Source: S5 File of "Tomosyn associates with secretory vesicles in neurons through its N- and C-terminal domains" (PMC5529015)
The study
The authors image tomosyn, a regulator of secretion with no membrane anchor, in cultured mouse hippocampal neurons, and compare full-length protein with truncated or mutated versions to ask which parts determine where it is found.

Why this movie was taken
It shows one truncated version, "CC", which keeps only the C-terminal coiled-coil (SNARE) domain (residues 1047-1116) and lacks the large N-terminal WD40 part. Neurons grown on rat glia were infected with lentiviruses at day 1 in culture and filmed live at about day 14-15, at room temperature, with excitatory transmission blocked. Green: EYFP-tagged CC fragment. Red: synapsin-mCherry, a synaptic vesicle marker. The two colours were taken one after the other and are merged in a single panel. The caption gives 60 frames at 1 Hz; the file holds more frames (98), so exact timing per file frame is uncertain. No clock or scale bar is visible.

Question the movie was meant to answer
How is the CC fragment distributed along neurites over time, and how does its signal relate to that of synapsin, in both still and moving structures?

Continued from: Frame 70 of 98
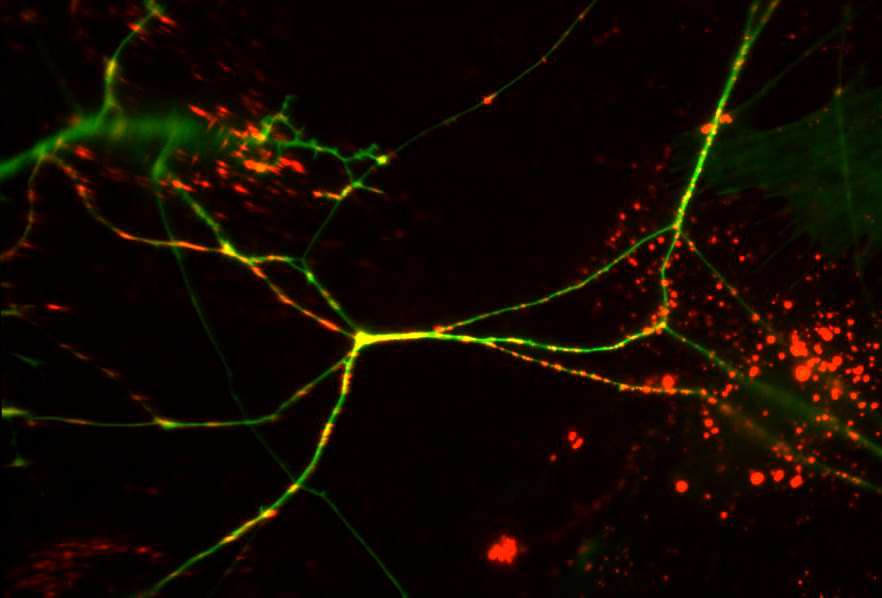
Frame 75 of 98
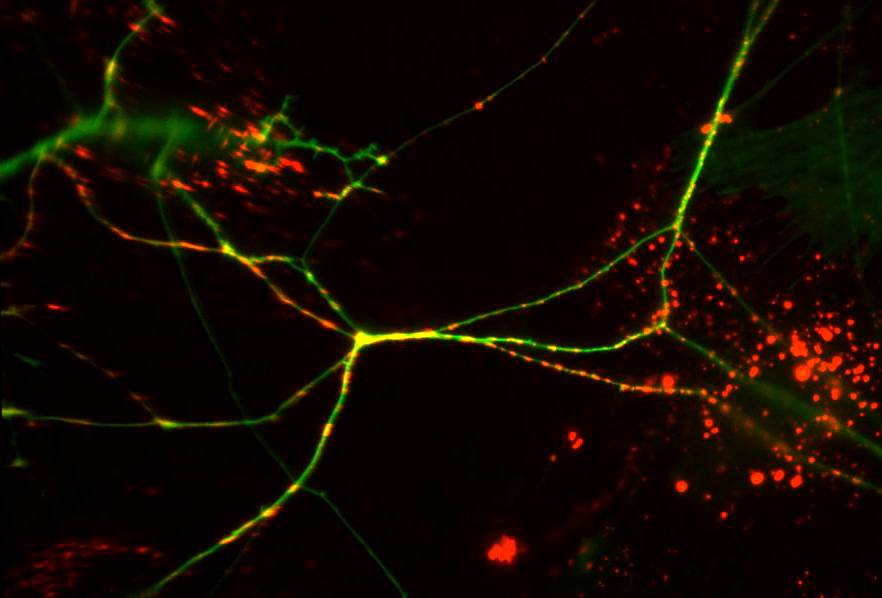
The vesicle packet on the thin upper axon leaves the weak bead it had met behind. Synapsin advances inward by a little more than the packet's own length without reversing, and a separate weak bead now sits just behind it, so the packet looks smaller and rounder. The bead's vesicles were therefore mostly passed rather than picked up, although some exchange during contact is possible. The resident spot farther out stays put.

The packet from the upper splaying branch enters the thick bundle and can still be followed as a bulge along the bundle's edge, moving inward. It therefore does not stop at the junction.

On the neurite descending from the bundle, an elongated synapsin patch tightens into a compact spot, perhaps as vesicles regroup within a bouton. The surrounding CC remains continuous and does not visibly concentrate with them. Nor does a clear CC peak follow the packet along the CC-dim axon, so the fragment's distribution still looks largely independent of vesicle movement.

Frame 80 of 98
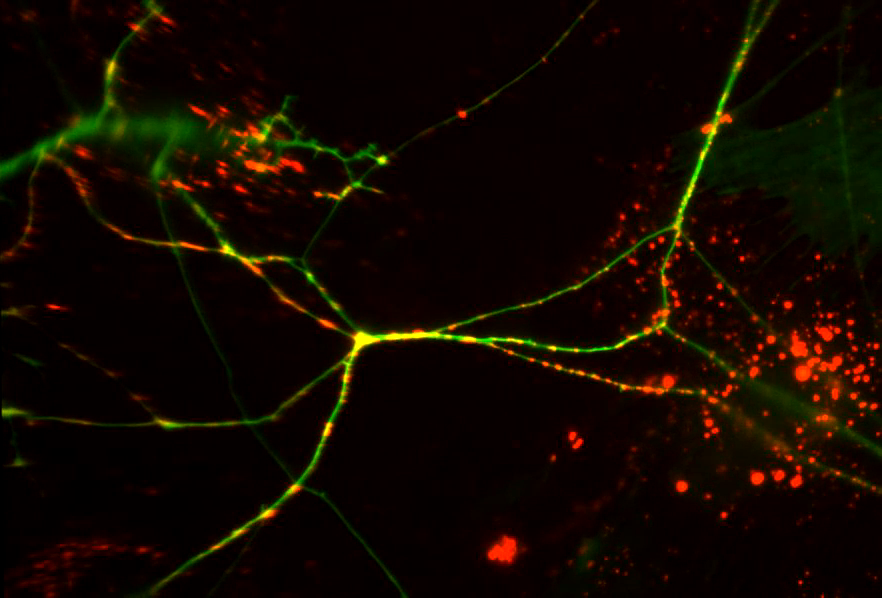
Motors are probably still carrying the vesicle packet inward along the thin upper axon. The synapsin packet advances by about twice its own length in three similar steps without reversing and stays compact. The weak bead it passed creeps the same way but falls farther behind, so the two are separate cargoes. From the inner end of the axon, a faint packet now comes the other way.

Inside the thick bundle, the packet from the upper splaying branch keeps moving inward along the bundle's edge. On the lower neurite, a small packet leaves a resident bouton beyond the side-branch point and merges with the synapsin at that point, while an elongated patch farther out weakens, perhaps as its vesicles redistribute.

The moving packet on the thin axon is strongly synapsin-positive, yet CC stays faint and even along that axon, with no travelling peak. The SNARE domain alone therefore still shows no clear co-transport with vesicles, although weak binding could go undetected.

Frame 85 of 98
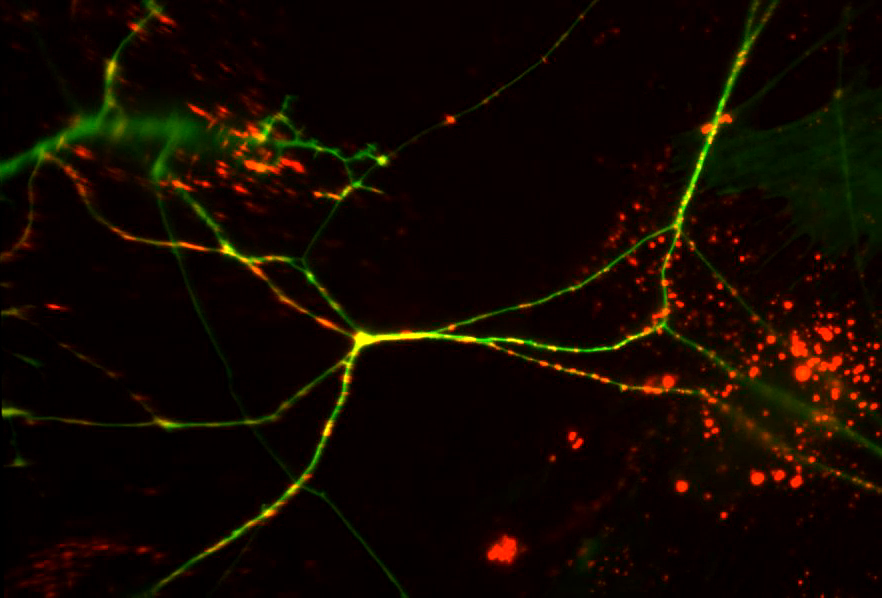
Motors are probably still hauling the vesicle packet inward along the thin upper axon, but more slowly. The compact synapsin packet advances by about one and a half lengths without reversing, roughly two-thirds of its progress over the preceding equal interval, while the resident bead farther out stays fixed. The weak bead it passed hardly moves. Repeated frames may explain individual halts, but the smaller total distance suggests a real slowing, perhaps from weaker motor engagement or local tethering.

On the lower neurite, a small packet emerges from the synapsin at the side-branch point on the side toward the bundle and moves off along the neurite. The packet that had just merged there has probably passed through, although the resident bouton could have released other vesicles. In the thick bundle, the packet from the upper branch continues inward and is now roughly midway along.

CC stays continuous through the side-branch point and shows no clear peak with the slowed packet. This still favours a dispersed pool, with weak vesicle binding unresolved.

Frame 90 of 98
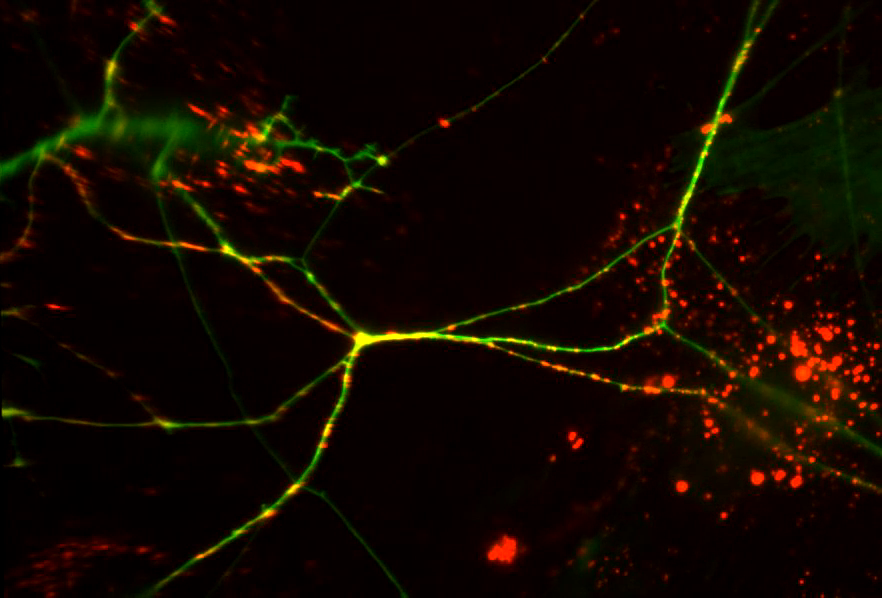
On the lower neurite, the small vesicle packet that emerged from the side-branch point now travels fast toward the thick bundle, probably carried by motors along microtubules. Its synapsin spot never reverses and nearly reaches the next resident bouton, while neighbouring boutons stay put and the synapsin left at the branch point tightens again. Resident vesicles there are therefore held while this packet moves on.

On the thin upper axon, the packet is nearly stalled, then edges inward by less than its own length. The lower packet covers several times that distance over the same frames, so frame duplication cannot explain the difference; tethering or weak motor engagement probably can. The packet in the thick bundle also keeps moving inward.

The lower packet stays synapsin-dominated along the neurite's edge, possibly in one axon of a fascicle. CC shows no peak moving with it and no loss behind it, so even fast-moving vesicles show no clear CC co-transport, though bright surrounding CC could hide a little.

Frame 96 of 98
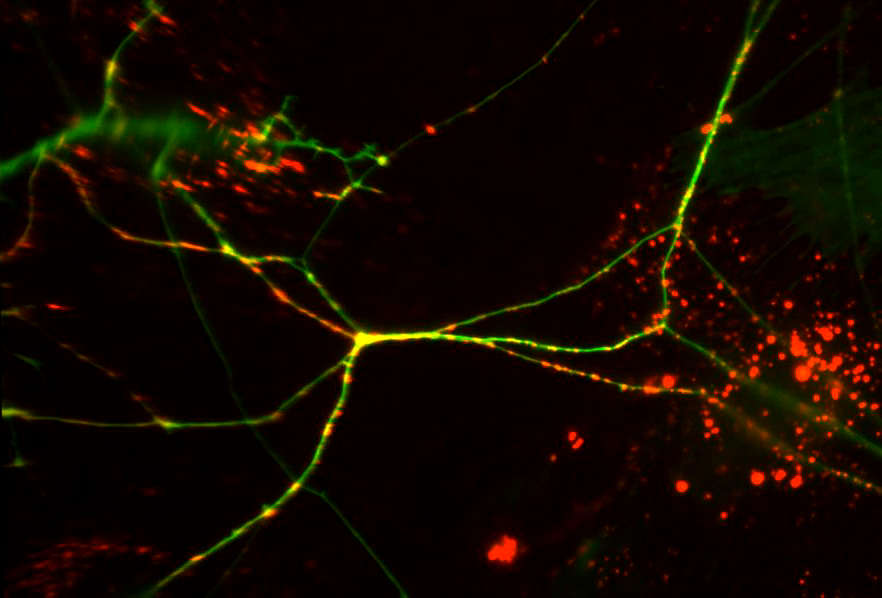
The fast vesicle packet on the lower neurite reaches the resident bouton, and a few frames later a similar synapsin spot separates on the bundle side and moves on. It has probably passed the bouton, as another small packet now leaving the side-branch point may also do, although mixing with the bouton's vesicles is possible. Resident clusters therefore do not capture every packet that touches them.

On the thin upper axon, the packet moves again after nearly stalling. Its synapsin spot advances inward by nearly two of its own lengths without reversing or breaking up, with smaller steps toward the end, as expected if motor engagement or local tethering keeps changing. The packet in the thick bundle approaches the hub where the neurites meet. On the synapsin-rich, CC-poor branch, an elongated patch gathers into a brighter spot, perhaps vesicles regrouping.

CC shows no matching concentration there and no peak with the thin-axon packet. The SNARE domain alone still looks mainly cytosolic or spread on axonal membrane, with weak binding to resident or moving vesicles not excluded.

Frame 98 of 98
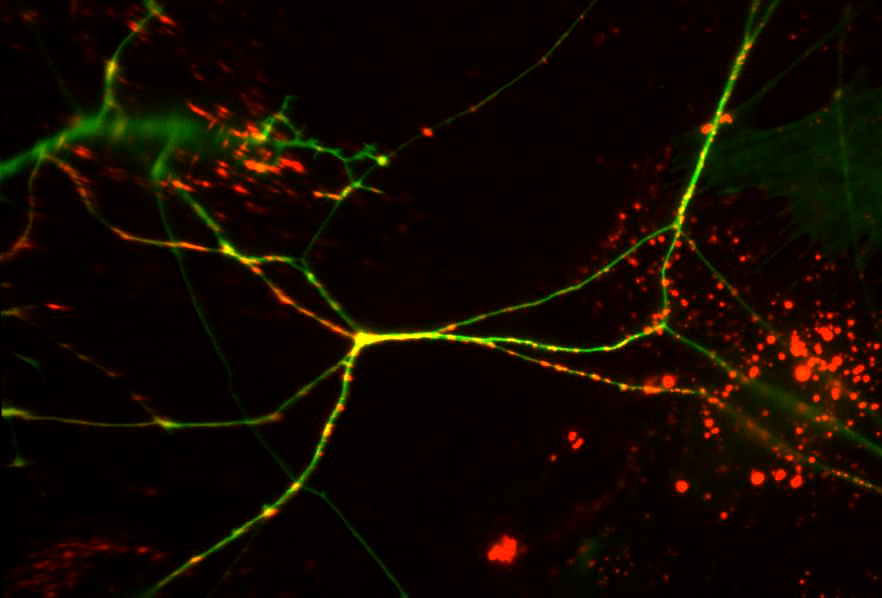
Motors probably still engage the vesicle packet on the thin upper axon. Its synapsin spot makes one more small inward step, about half its own length, then stays put in the last frame. That frame is probably a duplicate, since little else changes in it, rather than a motor pause. The packet stays compact and ends short of the CC-bright swelling ahead, so the movie does not show whether it joins resident vesicles there, passes on or turns back. On the lower neurite, the spot that passed the resident bouton moves slightly on. Most boutons keep their vesicles in place.

No CC peak accompanies these steps, and CC remains continuous along the neurites. Over the whole movie, synapsin packets paused, restarted, overtook one another and moved in both directions without visibly carrying CC. On the upper branch, a slow, weak CC brightening even drifted away from the bundle while the bright packet moved toward it. The SNARE domain alone therefore appears insufficient for clear enrichment on moving vesicles, and probably sits mostly in cytosol or along axonal membrane. Merged signals cannot exclude weak binding, and without full-length tomosyn here, the movie cannot show what the missing WD40 part adds.

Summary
In these axons most boutons hold their synaptic vesicles, while many small packets travel between them in both directions. Motors on microtubules probably haul them, though recycling vesicles can also move on actin [PMC7578807]. If the 98 file frames span the stated 60 s, each lasts about 0.6 s.

From frame 1, a bright synapsin packet on the upper splaying branch crept toward the thick bundle. It slowed after frame 18, was overtaken by a smaller packet around frames 33-37, restarted twice, reached the bundle mouth by frame 70 (about 43 s) and travelled along the bundle to the hub by frame 98. On the thin upper axon, a faint packet ran outward, a brighter one left some vesicles behind, and a bright packet entered near frame 23 (about 14 s) and moved inward to the end. On the CC-bright middle neurite, packets ran outward in frames 24-67. On the lower neurite, a small packet left one bouton near frame 75, passed the side-branch point by frame 82 (about 50 s) and probably passed the next bouton by frame 96.

Regular paired halts reflect duplicated frames, but packets that slowed while others moved differed genuinely, perhaps through tethering or motor engagement. CC stayed nearly continuous, apart from weak, slow outward-drifting brightenings on the middle and upper branches.

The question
Partly answered. CC spreads along neurites, including stretches between synapsin clusters. At still boutons it overlaps synapsin. Part of the brightening there is synapsin signal leaking into the CC display; the rest is usually slight, clearer at some lower-neurite boutons, and varicosity thickness could explain it. Fast-moving synapsin carries no CC beyond that leakage, which CC-free bodies show equally. The best test is the CC-dim thin axon (frames 30, 54, 80 and 98), supported by the upper branch. In the paper's full-length movie, by contrast, many moving synapsin packets carry a clear tomosyn peak. One slowly drifting cluster on the middle neurite (frames 37-98) does have CC about a sixth above its surroundings, perhaps a moving swelling or weak binding. The SNARE domain alone therefore looks mostly cytosolic or membrane-spread. Without a soluble EYFP control, those two cannot be told apart, and the CC movie alone cannot show which missing part drives vesicle association.

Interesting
1. Packets pass one another and pass fixed sites. On the thin axon, a spot left behind by an outward packet around frame 9 stays to frame 98 while other packets go by. A second weak bead, which the bright packet met at frame 65, separates behind it by frame 72 and still trails it at frame 98. Passing is likely; exchange is uncertain. Photoactivating synapsin in the packet would show whether label stays behind.

2. Slowing seems specific to each packet. The bright upper-branch packet was nearly still while a smaller one passed it on the same stretch, so the axon itself was not blocked. I am fairly sure of the difference, not its cause. Imaging microtubules and actin, or acutely disrupting actin, would test tethering.

3. One branch leaving the bundle stays synapsin-rich but CC-poor, with well under half the CC of its neighbour. Unequal infection is likely; selective CC exclusion is possible. A soluble third fluorophore, with tracing to the parent cell, would separate these.

